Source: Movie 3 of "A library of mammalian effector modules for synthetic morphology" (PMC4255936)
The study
The authors build tetracycline-inducible gene modules, each intended to control one cell behaviour (proliferation, elective death, adhesion, fusion or locomotion), and test them in T-REx-293 cells, a human embryonic kidney (HEK 293) line that stably expresses the tetracycline repressor.

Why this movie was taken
It is a control for the locomotion module (inducible Crk-II). The cells here are wild-type T-REx-293, carrying no module, with 1 µg/mL tetracycline. A monolayer at about 90% confluence was scratched to remove a strip of cells, and tetracycline was added at that time. Single panel, greyscale transmitted light, no fluorescent marker; the cell sheets lie left and right of the bare strip. Filmed on a LumaScope 500 (20x objective) at 37°C and 5% CO2, one image every 10 min for 12 h, from 6 to 18 h after tetracycline addition. The field is about 1 mm across; no clock or scale bar is visible in the first and last frames.

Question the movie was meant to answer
How do wild-type cells at the edges of a scratch behave over time in the presence of tetracycline?

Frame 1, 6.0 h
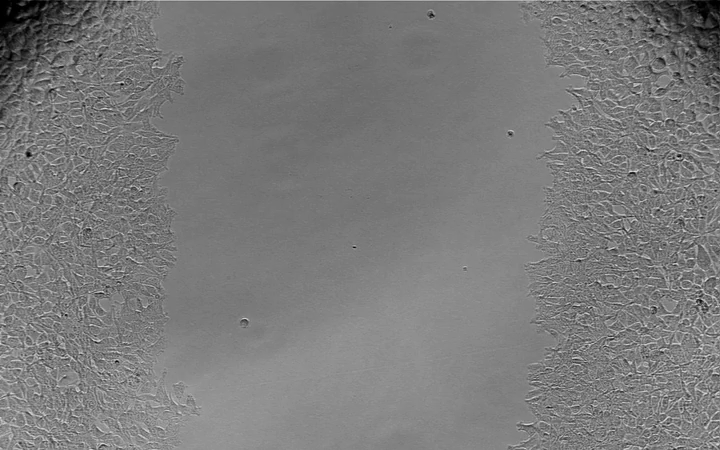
These are two sheets of wild-type T-REx-293 cells facing each other across about half a millimetre of bare substrate. HEK 293 cells hold one another through fairly weak cadherin junctions and grip the dish through integrin adhesions. Scratching removes neighbours from one side of the border cells. In other cultured sheets, that loss of contact lets Rac-driven actin polymerisation push protrusions into the free space, while new adhesions provide traction and junctions tow the cells behind. Crk-II, the effector in the locomotion module, is known to link adhesion signalling to Rac through DOCK180. These cells carry only their own Crk and the tetracycline repressor; the drug should release the repressor but has no module to switch on. The movie therefore measures baseline edge advance, including any effect of tetracycline itself and any contribution from proliferation.

Six hours after scratching, both margins are attached and ragged, with border cells extending tapered, pointed protrusions into the gap. Several cells behind them lie elongated toward it, suggesting that the edge has already polarised, although one frame cannot show movement. Deeper cells are packed and polygonal, with small holes consistent with subconfluence. The few isolated round bodies in the gap are probably detached or dying cells, not migrants.

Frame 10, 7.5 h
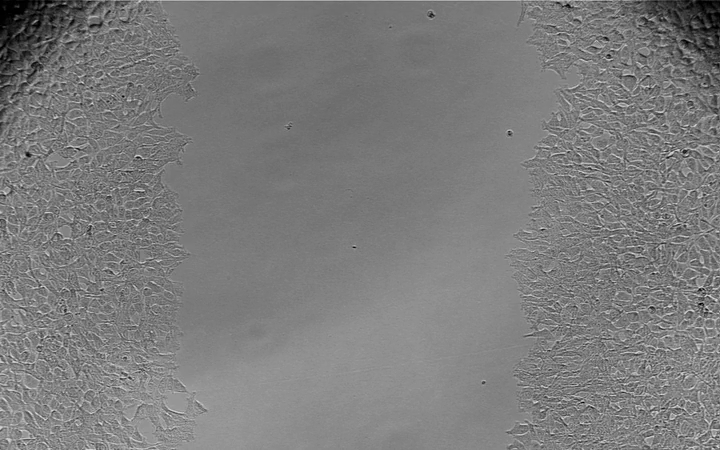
Both sheets are now advancing into the gap by collective crawling, confirming the polarity inferred at 6 h. Each margin has gained about 15-17 µm in 1.5 h, fairly steadily and at similar rates. HEK 293 cells typically take a day or two to double (43 h in one adherent serum culture, PMC9485887), so division could add about 2-4% more cells in this time, while the covered area in the field grows by about 6%. Protrusion, spreading and traction therefore probably supply a large part of the movement, with some room for growth.

Pointed border cells keep leading, and cells several rows behind them on the right lie increasingly elongated toward the gap, consistent with tension passing through junctions. That coupling looks imperfect. Low on the left margin, two border cells pull clear of the cells behind until, at about 6.7 h, no more than a thin thread joins them to the sheet; they touch their neighbours again by 7.0 h and enclose a hole. Leaders can thus briefly lose contact and regain it, without migrating off alone. Notches between advancing lobes also deepen, as if cells pull forward faster than followers fill in.

One round body drifted along the gap and out of view, supporting its reading as detached.

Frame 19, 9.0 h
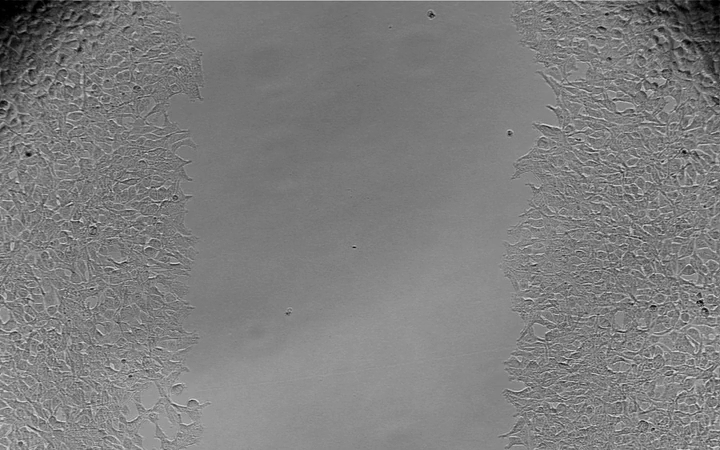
Both sheets keep crawling inward as largely connected fronts, gaining roughly 11-12 µm per side, a little less than before. Progress is uneven: pointed cells on the upper right reach further out, while parts of the left margin fill in between leaders. The lower-left leaders hang from their neighbours by thin contacts that repeatedly narrow and re-form, so junctions there barely hold against traction, yet no cell crawls away alone.

The earlier idea that notches simply deepen needs qualifying. On the upper right, border cells bridged one by about 8 h, enclosing bare substrate as a hole that narrows while the front moves past. Other openings appear several rows back in the right sheet, and the lower-left leaders remain joined by thin strands around holes. The sheet is thus stretching and rearranging, probably because weak junctions yield locally where followers lag.

Two rounded cells now sit among those lower-left strands, one of them standing clear of visible neighbours; mitotic rounding or loss of adhesion could explain them. A small clump drifted along the gap without crawling, as expected of detached material.

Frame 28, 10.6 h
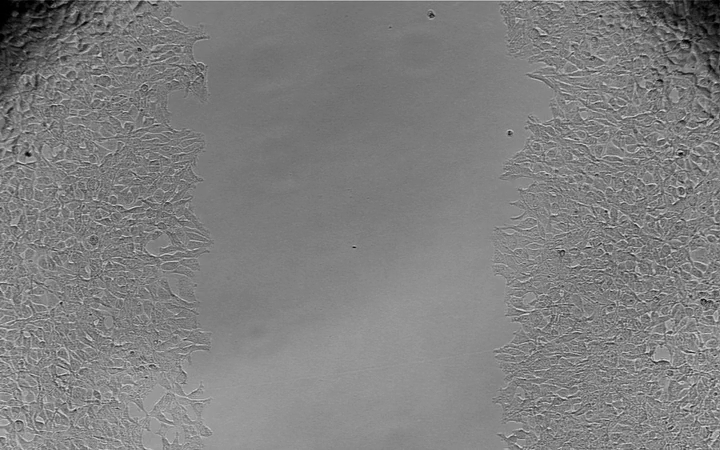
Both sheets are still crawling inward as connected fronts at the recent pace, each gaining roughly 10-12 µm on average. Wild-type cells thus sustain modest collective migration in tetracycline without the Crk-II module.

Cells also divide while they advance. One of the two rounded lower-left cells becomes a two-lobed pair between 9.2 and 9.4 h, then flattens into pointed daughters by about 10 h, so its rounding was very probably mitotic; the other respreads by 9.2 h without visibly dividing. At the same time, midway down the left margin and several rows back, another large rounded cell gives way to a round pair, and a gap opens beside that pair by 9.4 h. The pair then flattens while the gap widens and persists, with elongated cells stretched around it. Mitotic rounding, which retracts a cell from its neighbours, probably started this opening, and traction from the advancing cells may have enlarged it.

Coupling between leaders and followers remains uneven. Small bays between neighbouring left leaders fill in, while the large upper notch stays open under an overhanging lobe. Conversely, cells have largely covered the upper-right opening, so some gaps are temporary.

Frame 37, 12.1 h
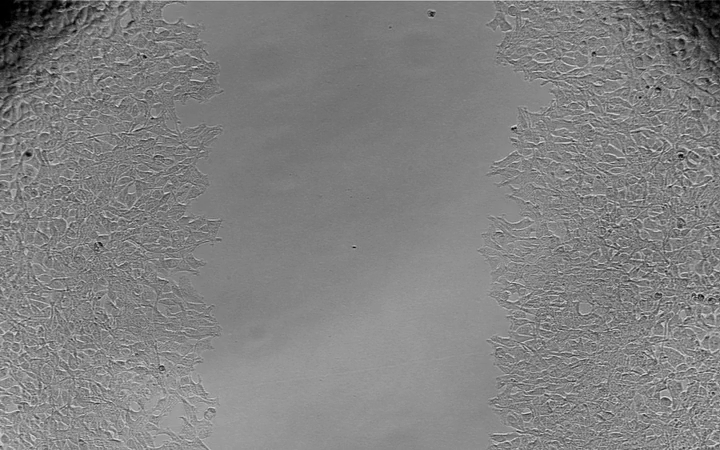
Both sheets keep crawling inward as connected fronts at roughly the same pace, each gaining about 10-15 µm, and no leader has migrated off alone. In tetracycline without the module, wild-type cells thus show no sign of switching to faster or solitary movement. Advance stays uneven: lobes extend on either side of the upper-right notch while its base hardly moves, whereas the upper-left notch narrows.

The gap midway down the left margin is still open at 11.1 h but closes by about 11.4 h, as neighbours spread a thin sheet of cytoplasm across it. On the right, a small opening appears behind the border by 11.2 h and disappears by 11.9 h. Local separations are therefore often reversible, probably because adjacent cells respread and renew contacts. The lower-left leaders still pull across open spaces.

A round body near the right margin stays put until border cells reach it at about 11.9-12.1 h and shift it slightly, suggesting it was loosely attached rather than crawling.

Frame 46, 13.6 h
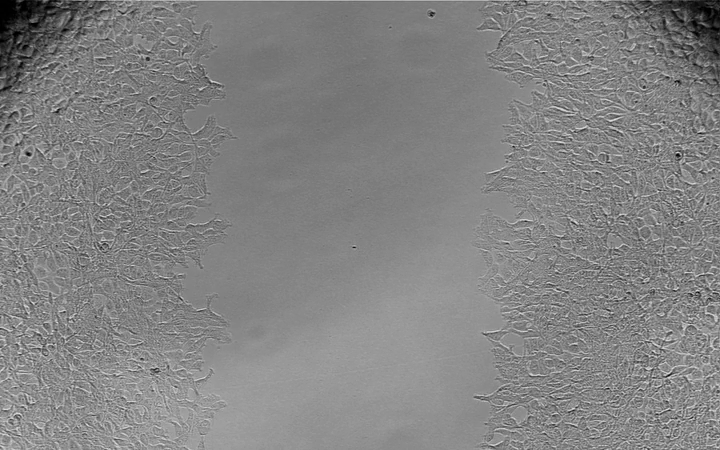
Both sheets keep crawling inward as joined fronts, the left margin gaining about 5 µm on average and the right about 10 µm, with some leaders going further and none migrating off alone. Wild-type cells therefore sustain a modest collective advance more than 13 h into tetracycline.

The clearest change is followers catching up. The upper-right notch, whose base had barely moved, becomes shallower as cells along its lower side spread forward. The upper-left bay narrows at its mouth as the lobe below it curves upward, while its smooth concave edge suggests contractile tension between neighbours, probably actomyosin-based.

Elsewhere, leaders still outrun their neighbours. A new opening widens behind the lower-left leaders between about 12.6 and 13.1 h and then shrinks by 13.6 h, and other spaces behind them become smaller. A forked, pointed protrusion extends from a lower-left lobe by about 13.1 h, and lower-right leaders reach out with small openings behind them. Catch-up and local separation thus continue together.

Border cells advance around the round body on the right and push it along the margin. It fades from view at about 13.1 h, but a similar dark body lies among the border cells again by 13.4 h, so they probably carry or override it rather than take it in.

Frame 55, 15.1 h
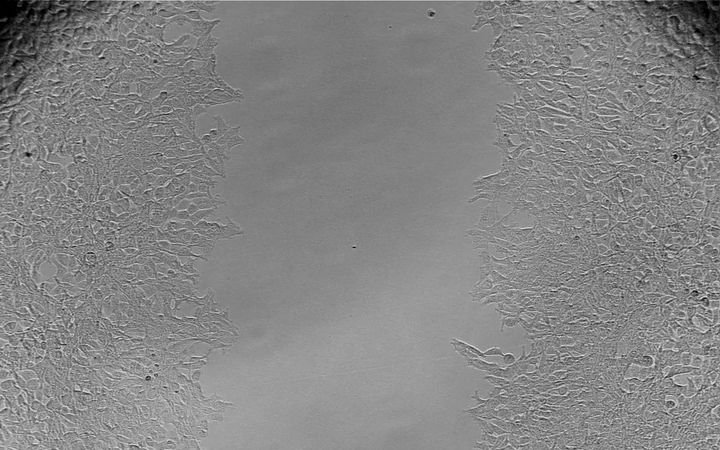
Both sheets keep advancing as joined fronts, most parts gaining about 10-15 µm, but one lower-right group now outruns its neighbours. Its front moves roughly 60 µm from its place at 13.6 h, reaching about 40 µm beyond the old border. The surge starts by about 13.9 h, while a side strand still ties the group to the leader above it. That strand thins and parts at about 14.6 h, opening the hole behind it to the gap, but the group keeps a similar speed, about 45 µm/h, and then stretches into a narrow spearhead. Its own traction therefore probably broke the strand; release of the strand cannot have started the surge. The group remains attached at the base, so wild-type cells can form a tethered spearhead in tetracycline.

Division continues at the border. Rounded cells become round pairs on the rim of a right-hand bay by 14.8 h and inside the upper-left bay by 15.1 h, as expected of mitosis.

Elsewhere, followers almost fill the upper-right notch, continuing the earlier catch-up. Border cells bridge that right-hand bay by about 14.8 h, enclosing bare substrate. On the upper left, the lobe above the bay extends a pointed front from about 14.5 h, advancing some 25 µm, while the bay stays open. New openings behind the uppermost left leaders suggest that traction locally outpaces follower movement.

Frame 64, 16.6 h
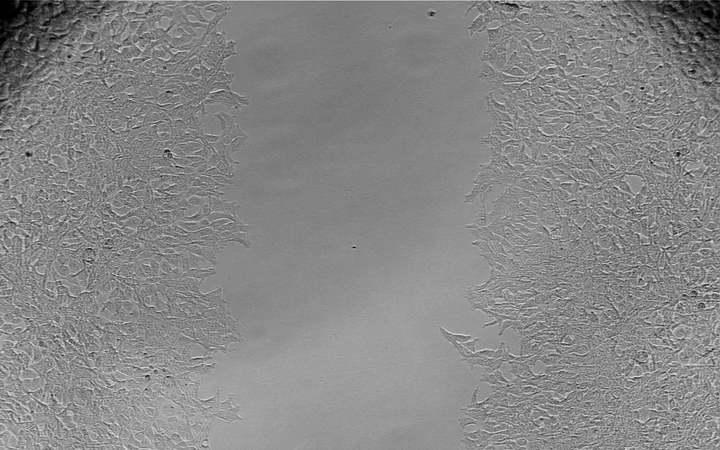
Both sheets keep crawling inward as joined fronts, margins gaining about 12 µm on average, so the baseline advance in tetracycline continues without clear acceleration. The lower-right spearhead extends only another 20-25 µm. A round cell in its base becomes two small round bodies at about 15.3 h and these then flatten, probably a division within the tether. The tip cell stretches into a thin point but stays attached at its base, where cells form a broader cluster around openings; pull from the tether may restrain it.

Followers spread forward along the upper right, straightening that margin. The opening enclosed lower on that edge is still present at 15.5 h and closes by about 16.1 h as cells spread across it. On the upper left, lobes curve toward each other and narrow the bay's mouth to roughly 10 µm without sealing it. One border cell on the lower lobe shows bare substrate along its sides at about 16.0-16.3 h, then touches its neighbour again by 16.5 h.

Deep in the right sheet, roughly 200 µm behind the border, cells part from about 16.0 h. A round cell sits on the rim of that opening at 16.1-16.3 h, two smaller round bodies replace it by 16.5 h, and these flatten by 16.6 h. Mitotic rounding and division probably opened this space, though tension transmitted from the edge could have added to it.

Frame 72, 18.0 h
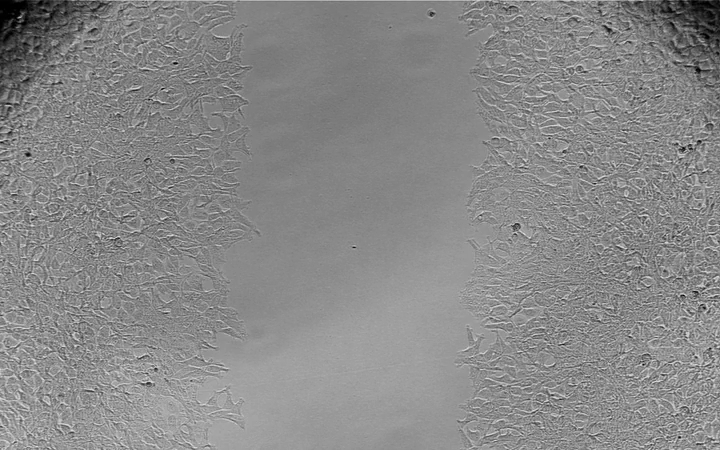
Both sheets are still crawling inward as joined fronts, gaining about 8-11 µm on average, and the gap is still roughly 320 µm wide. Over 12 h, wild-type cells in tetracycline have advanced about 93 µm per side without closing the scratch or releasing a solitary migrant.

The lower-right spearhead reverses: its tip stays extended until 17.0 h, then snaps back some 25 µm by 17.2 h and becomes a compact, pointed cluster. Its front adhesions probably failed while the tether stayed under contractile tension, supporting the earlier idea of restraint.

The opening deep in the right sheet narrows by 17.3 h and has nearly closed by 17.5 h, so that separation was also reversible. Elsewhere in that sheet, one cell near the border abruptly turns knobbly at about 17.2 h and condenses beside a new opening, suggesting apoptosis, although no death marker confirms it. Deeper in the sheet, a compact dark body that has sat there since 6 h gains a knobbly cluster beside it from about 17.2 h, which then scatters into small bodies; a neighbouring cell may have died there, but older debris could contribute. Scattered death could open local spaces, but neighbours keep advancing.

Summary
Wild-type T-REx-293 cells respond to the scratch by crawling collectively. Border cells with a free side extend pointed protrusions and probably pull on the substrate through integrin adhesions, while cell-cell junctions keep followers attached. At 6.0 h both margins already look polarised. By 18.0 h each has advanced about 93 µm, roughly 8 µm/h, narrowing the gap from about 510 to 320 µm. Cells divide in both sheets during the advance. The covered area in the field grows by about 38%; with doubling times of one to two days (43 h in one adherent HEK 293 culture, PMC9485887), division could add roughly 20-40% more cells, so growth may contribute substantially.

Coupling within the sheets is loose but recoverable. Lower-left border cells almost lose contact at 6.7 h and rejoin by 7.0 h, and the upper-right notch, deep at 12.1 h, is almost filled by 15.1 h. A lower-right group surges from about 13.9 h, parts from its side strand at about 14.6 h and stretches into a tethered spearhead, then recoils between 17.0 and 17.2 h. A cell near the right border becomes knobbly and condenses after about 17.2 h, suggesting apoptosis.

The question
In tetracycline, wild-type edge cells advance slowly as ragged, connected fronts and do not close the scratch by 18 h. No lasting solitary migrant leaves either sheet; even the spearhead at 15.1 h remains tethered. The frames at 6.0, 12.1 and 18.0 h show this best.

The movie answers the descriptive question clearly for this field and period, so it gives a baseline for the Crk-II module. It has no untreated cells, but the companion untreated wild-type movie advances about 89 µm per side in 12 h, so tetracycline has no large effect in these single fields. The Crk-II clone in tetracycline advances about 180 µm per side, against roughly 55-65 µm without it, which supports the module but also rests on one field each. The first 6 h here are unseen, and migration is not separated from proliferation by a division block.

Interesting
Some openings form where cells round up and divide: midway down the left sheet at 9.4 h, and deep in the right sheet at 16.0-16.5 h. Both reseal within about two hours. In Drosophila epithelium, cells lower E-cadherin as they round for mitosis (PMC7132200), so division may locally loosen these weak junctions. The association is visible in a few cases; the cause is a guess. Labelled cadherin with a nuclear marker, or blocking mitotic entry, would test it.

The spearhead reaches about 45 µm/h before its side strand parts and does not speed up afterwards, so the surge probably broke the strand rather than the reverse. Its later 25 µm recoil within about ten minutes suggests stored tension released when front adhesions failed. I am moderately confident, from one example. Laser-cutting the side or base attachments of other leaders, with paxillin and myosin imaging, would test it.

Both fronts slow slightly, from about 28 µm per side in the first 3 h to about 22 µm in the last; the untreated companion slows similarly, from 25 to 21 µm. Fading wound signals, thinning of the border or medium depletion could explain this better than tetracycline. Confidence is low, because the difference is small. Edge tracking across replicate fields, with fresh medium, would test it.

